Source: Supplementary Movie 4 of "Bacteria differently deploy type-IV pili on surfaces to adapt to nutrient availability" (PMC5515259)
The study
The authors track thousands of single Pseudomonas aeruginosa cells on surfaces in flow cells under different nutrient conditions, follow the two poles of each cell separately, and sort the cells by how they move using type-IV pili.

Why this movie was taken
It is one of a set of example movies, each showing a single cell from one motility class. The cell is on glass, filmed in bright field with a 100x oil objective; no fluorescent marker is mentioned. The strain is not given for this movie, but is probably the flagella-deficient ΔfliM mutant used for the classification. Top left: the cell, with the tracked path of its leading pole in yellow. Top right and bottom left: velocity of that pole along (V∥,lead) and perpendicular to (V⊥,lead) the cell's long axis, from -0.2 to 0.2 µm/s, drawn in blue against time; a red dashed line marks zero. The time axes run from 0 to beyond 1000 s. Original acquisition was 10 frames per second; the interval between movie frames is not stated. No scale bar.

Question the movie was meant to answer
How, if at all, do the cell and its leading pole move over time, along and across the cell axis?

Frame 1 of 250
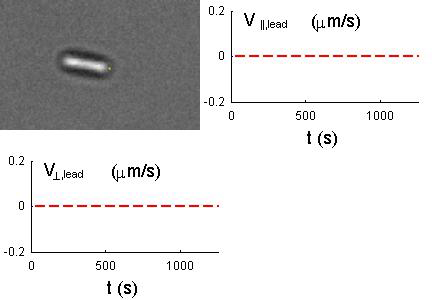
A single Pseudomonas aeruginosa cell rests on glass, and the question is whether, and how, it can pull itself along. In this species, type-IV pili are known to emerge mainly at the poles: the PilB motor assembles pilin into a filament, the tip sticks to the surface, and PilT-driven disassembly retracts it, dragging the cell. Pili pulling from one pole tend to move the rod along its axis, whereas off-axis tension, or the sudden release of one pilus while others stay taut, can swing a pole sideways. Pili at both poles may oppose each other, and adhesion to the glass resists them all. If this is the ΔfliM mutant, as is likely, flagellar propulsion is excluded. The pili are too thin to see in bright field, so their activity must be inferred from how the leading pole moves along and across the axis.

For now the cell lies flat, its whole length in similar focus, as expected of a rod attached along its side rather than standing on one pole. It shows no clear division constriction and has no neighbours to push or hold it. The leading pole carries only its starting mark and both velocity plots are empty, so the cell could equally be pulling, held in balance or inactive.

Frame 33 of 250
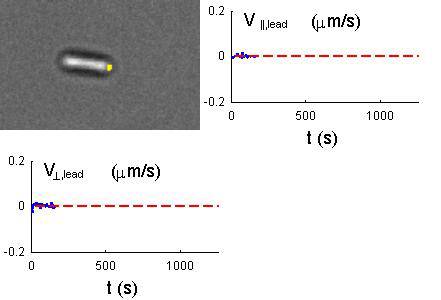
The cell stays anchored through roughly the first 160 s, with no net travel along its axis, but its hold already lets it turn a little. Its leading pole has retraced the same tiny patch, much smaller than the cell's width, and both velocity components stay within about 0.02–0.03 µm/s of zero. The rod nevertheless loses about 5° of tilt, partly in the first 40 s and then in small rocking steps, as the leading end eases sideways by about a tenth of the cell's width.

In other work, type-IV pili drag P. aeruginosa at roughly 0.1–0.3 µm/s (PMC11125545), so an unopposed pull lasting several seconds should stand out here, and none does. Adhesion along the cell's side, probably through surface proteins or polysaccharide, could hold it against travel while allowing slow rotation. Alternatively, pili at both poles may be pulling against each other, or may not be extended or attached. A slow turn alone cannot separate these, and 160 s is too short to call the cell permanently stuck.

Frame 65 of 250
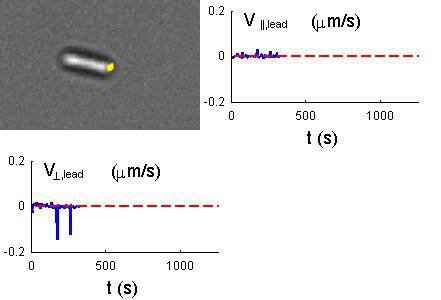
The cell stays anchored but is no longer quiet: its leading pole gives two abrupt sideways jerks, at about 175 s and 260 s. Both go the same way across the axis, reaching roughly 0.15 and 0.12 µm/s, while motion along the axis shows only blips of about 0.03 µm/s. Each jerk leaves the leading end only about a tenth of the cell's width or less to one side, and the rod tilts more, by about 2° and then 4°, while the far end hardly moves. The leading pole therefore swings about a hold in the far part of the cell. Between the jerks it creeps back the other way over about 50 s.

This looks like slow loading followed by sudden release. A taut type-IV pilus may detach while others pull the pole off-axis, or a lateral adhesion may give way; a short off-axis retraction is also possible. In crawling P. aeruginosa, pilus-dependent movements faster than 0.09 µm/s are counted as slingshots (PMC4263163), and both jerks exceed that. Such bursts can be far shorter than the gap between the views seen here, so high speed and small net shift are compatible. Complete pilus inactivity now looks unlikely.

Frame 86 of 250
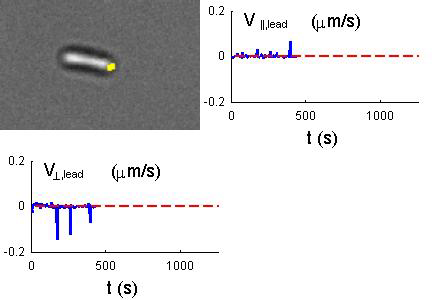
The cell stays pinned, but its hold keeps shifting: the rod rocks by about 3° and back around 330–355 s, and its leading pole jerks a third time near 395 s. Unlike the two earlier, mainly sideways jerks, this one has nearly equal parts along and across the axis, about 0.07 µm/s each, so the pole moves obliquely at roughly 0.1 µm/s. Both velocities fall straight back to zero, and the leading end does not settle on the side it jerked toward.

The far end slips outward along the axis by roughly a tenth of the cell's width during the jerk, away from the leading pole, and returns over the next 30 s. Pili pulling at both poles would stretch tension between the ends in this way, and a release at one could let both rebound; a brief change in focus or a slight lift of one end could also move the apparent ends apart. All three jerks share the same sideways sign, hinting at a lasting asymmetry in the attachments, but their spacing is irregular, with no clear rhythm.

The pole's track has spread slightly outward, partly before the jerk. Slow elongation could contribute, but the shift is too small to tell. No sustained crawling has begun.

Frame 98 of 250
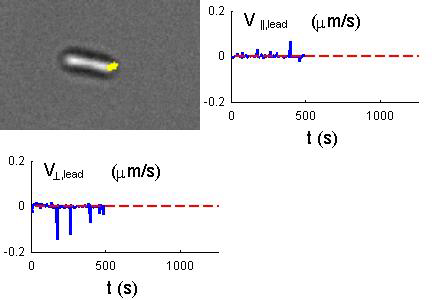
The cell remains pinned, but its attachments let go at one end and then the other. Over about 60 s the leading pole makes two more sideways twitches, near 460 s and 485 s, with the same sign as the earlier three but reaching only about 0.03–0.04 µm/s. At the first, the leading end snaps sideways by about a tenth of the cell's width within 5 s and the rod tilts about 5° more, while the far end stays put; a slight backward axial step of about 0.02 µm/s goes with it. At the second, the far end jumps the same way, further than the tracked end, and the rod loses a few degrees again. Together the two steps leave the whole rod shifted sideways.

Before this, the rod had been losing tilt for about 100 s, so a slow turn one way again ends in a snap back, as if tension builds and an attachment fails. The pivot changes from the far part of the cell to the near part in 25 s, so neither end is a fixed anchor; pili or adhesions near both poles probably share the load. The low peak speeds do not mean small moves, since these steps displace the ends as much as the earlier jerks did.

The leading pole's track has also crept slightly outward without a new forward spike, which a weak pull or slow elongation could explain. No net crawling has appeared.

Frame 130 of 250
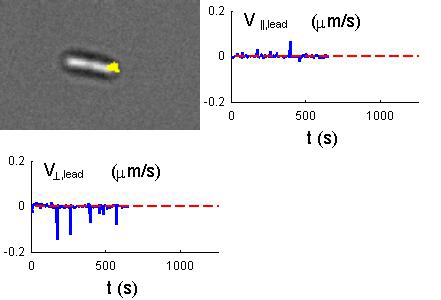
The cell stays pinned along its axis, but its leading pole gives a sixth sideways twitch near 570 s, with the same sign as the others. It reaches about 0.08 µm/s, with no matching axial spike, and falls straight back to zero. The rod tilts about 3° more at that moment and loses it again within about 15 s. Similar swings around 540 s and 610 s come without a clear velocity spike, so the leading end is rocking repeatedly about a hold that gives and recovers.

The pole's track hardly widens at the twitch and gains a small sideways extension only around 600–630 s, when neither velocity rises above noise. A creep of a few nm/s could hide there.

The twitch again fits a brief off-axis pull or a sudden release of tension, and its quick reversal suggests elastic recoil against attachments that stay in place. The creep would suggest an adhesion yielding slowly under a steady load. The far end also eases slowly sideways by less than a tenth of the cell's width, though stage drift could add to that. A one-sided attachment or pull remains likely, and there is still no crawling.

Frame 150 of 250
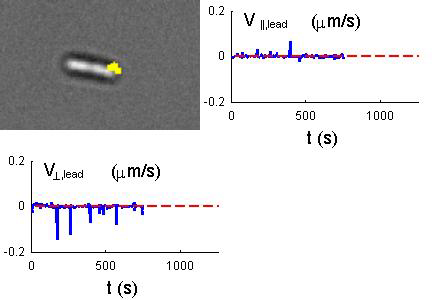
The cell's hold gives way again near its leading end, though the cell still does not crawl. The rod first turns slowly, losing about 4° of tilt by 690 s; then near 695 s the leading end snaps sideways by about a tenth of the cell's width and the tilt jumps back by about 4° within 5 s. The far end hardly moves at that moment, so the rod pivots about its far part. The leading pole's sideways velocity shows only a weak blip of both signs then, about 0.015–0.02 µm/s, so the swing was probably slower than the early jerks. A seventh same-sign twitch follows near 745 s, reaching only about 0.03–0.04 µm/s, while axial velocity stays near noise.

The slow turn ending in a snap repeats what came before 260 s and 460 s, and fits tension that builds against an attachment until it fails, perhaps with pili at both poles pulling. Over the whole interval both ends also drift together sideways by about a tenth of the width; attachments slipping along the body could do this, but so could stage drift, since no fixed object is in view. The leading pole's track extends a little outward and sideways, which a weak pull or slow elongation could explain.

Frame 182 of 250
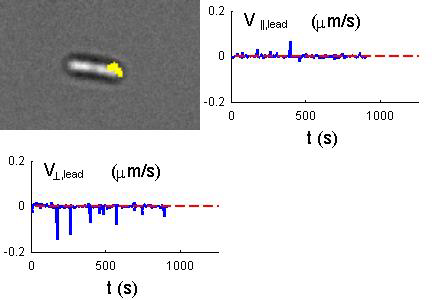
The cell stays held for another 160 s or so, while its leading pole creeps outward and sideways. The pole's track extends mainly around 790–830 s, when neither velocity rises above noise, so there was no fast pull. An eighth same-sign sideways twitch comes near 890 s, reaching about 0.04 µm/s with almost no axial motion, and the rod's tilt falls by only a degree or two.

Slow elongation now looks somewhat more plausible for the outward part. The leading end has moved outward more than the far end has followed, so the rod is getting longer, and wall growth in a rod whose side is held would push a pole out this slowly. The far end has also slid slightly in the same direction, so a little axial slipping of adhesions, or stage drift, probably adds to it. Growth alone would not explain the sideways part, which both ends share for a time and which could be yielding attachments or drift. Most recent twitches are weaker than the first three, but the sixth matched the third, so there is no steady decline to read as fading pilus tension or firmer adhesion.

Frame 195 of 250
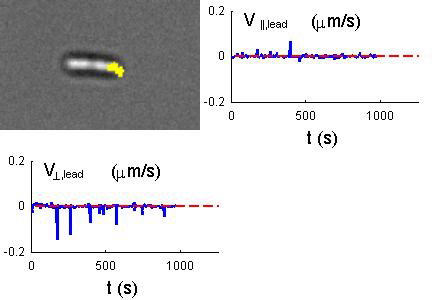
The cell pivots slowly on the glass, with none of the sudden jerks seen before. Over about 70 s, mostly after 930 s, the rod loses a few degrees of tilt. Its leading end appears to swing back slightly, away from the sideways edge of the pole's track, while both velocities stay near zero. A turn this slow, only a few nm/s at the pole, suggests attachments relaxing or yielding gradually rather than a fast pilus retraction or a sudden release. The persistent one-sided load proposed earlier therefore need not have dragged the pole permanently one way.

The far end now reaches slightly further out, while the leading end does not retreat along the axis. This gives modest support to elongation over crawling, though a small focus change could also alter the apparent ends. The bright interior divides more clearly into two lobes with a dimmer middle, which might reflect nucleoid segregation or early division. The outline has no definite constriction, so septation is not established.

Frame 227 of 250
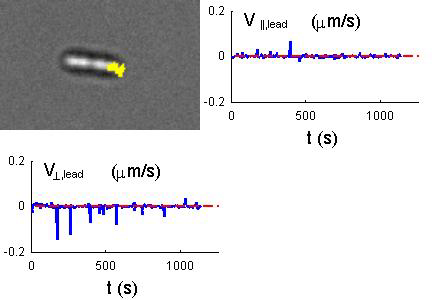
The cell stays pinned along its axis, but its sideways behaviour changes: near 1030 s the leading pole twitches in the opposite direction from all eight earlier events. It reaches only about 0.035 µm/s, with no axial spike, and a weaker same-direction blip near 1110 s barely clears the noise. The leading end settles slightly to the new side and the pole's track gains a short branch there. The one-sided load inferred earlier is therefore not permanent: a pilus or adhesion holding the pole to one side may have let go, or a pull may have begun on the other side.

The leading end then rocks both ways, swinging back near 1075 s without a velocity spike and away and back again around 1105–1115 s, each time turning the rod by about 2–4°. The far end takes one small sideways step near 1105–1110 s and ends more displaced than the leading end, leaving the rod steeper. That undoes part of the previous slow turn, which now looks more like reversible rocking than lasting relaxation. The fast swings are about the far part of the cell, while the net change is mostly at the far end, so both ends hold loosely and neither is a fixed pivot.

The dim zone between the two interior lobes is deeper, consistent with nucleoid segregation or an early stage of division, but the outline shows no clear constriction.

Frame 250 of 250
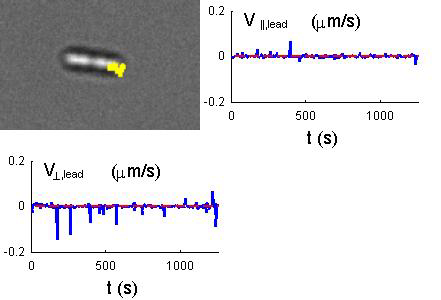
The cell ends the movie still pinned, but with its liveliest spell since the early jerks: its leading pole twitches one way across the axis near 1215 s at about 0.065 µm/s, then the opposite way near 1235 s at about 0.09 µm/s. The return comes with a backward axial step of about 0.03 µm/s. The rod first loses a few degrees of tilt, near 1175 s, then swings steeper again at the end, its far end moving more than the tracked one.

Such a quick reversal fits opposing tensions, one pull or attachment releasing and another taking over. The far end also slides outward along the axis by more than a tenth of the cell's width around 1205–1225 s and then comes part of the way back, so activity near the far pole is plausible, though no pili are visible and a focus change could mimic some of it. This spell weakens the idea that the load was fading or firmly one-sided.

Over about 1250 s, the leading pole jerks mostly across the axis and never sustains travel along it. Its track lengthens only slowly, which fits elongation with slight slipping better than crawling. The two interior lobes are now strongly separated, but no constriction or division appears.

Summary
In *P. aeruginosa*, type-IV pili extend from the poles, stick to the surface and retract, pulling the cell against its adhesion. No pili are visible here, so their role is inferred. The authors present this cell as bipolar-attached and stalling, and the rod indeed lies flat throughout and never crawls. It turns slowly by about 5° until about 160 s, then its leading pole jerks sideways near 175 s (0.15 µm/s), 260 s (0.12 µm/s) and obliquely near 395 s. Further sideways twitches follow near 460, 485, 570, 745 and 890 s, all with the same sign. Several times the rod creeps round one way over tens of seconds and then snaps back by 4–5°, as at 260, 460 and 695 s, which suggests tension building until an attachment fails. The one-sided load is not permanent: the rod slowly loses tilt after about 930 s, the pole twitches the opposite way near 1030 s, and it jerks both ways at 1215–1235 s. The rod ends within a few degrees of its starting tilt and is longer. In the study's companion movie of a cell lacking flagellum and pilus (ΔfliCΔpilA), both velocities stay within about 0.015 µm/s of zero for 1500 s, so the jerks here are well above tracking noise and probably depend on pili. Simulations show how opposed pili can trap a cell in a tug-of-war, with a sudden jump when one is released (PMC5385500).

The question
The leading pole stays almost still, interrupted by brief jerks mainly across the cell axis. Across the axis it reaches about 0.15 µm/s; along it, the largest spike is about 0.07 µm/s, and velocity otherwise stays near zero. The jerks leave net shifts of only about a tenth of the cell's width. The body rocks by several degrees and the pole's track lengthens slowly, but no sustained travel develops. The movie answers how this pole moves clearly: frames 65 and 86 show the strongest jerks, frames 98 and 150 the snaps after slow turning, frame 195 the slow pivot, and frames 227 and 250 the reversals. It answers whole-cell motion only partly, because the far pole's velocity is not plotted. It does not show what drives the jerks, and one cell cannot show how common this behaviour is.

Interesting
1. The cell probably grows while held. It is roughly 15–20% longer by frame 250, and the leading end accounts for most of the change. The far end is not fixed: it slides slowly toward the leading end until about 900 s and then most of the way back, which could be slipping or stage drift. Confidence is good that it lengthens but moderate for the amount, because focus and the overlaid track blur the leading end. Fixed surface beads, with and without growth arrest, would test this.

2. The pivot moves. At 260, 460 and 695 s the leading end swings about the far part of the cell, while at 485 and 1235 s the far end moves more. Adhesion may therefore fail now at one pole and now at the other, as expected if both are attached. Confidence is moderate to good for the movement and low for the cause. Tracking both poles while imaging contact by TIRF or interference reflection would locate the anchors.

3. Eight same-sign jerks precede a late switch to both directions, perhaps as a pilus or adhesion is replaced. Confidence is good for the sequence but low for the cause. Labelled pili, compared with *pilT* mutants, would test it. The dim zone between the interior lobes deepens steadily from about 500 s without a clear constriction; a nucleoid dye would show whether chromosomes are separating.

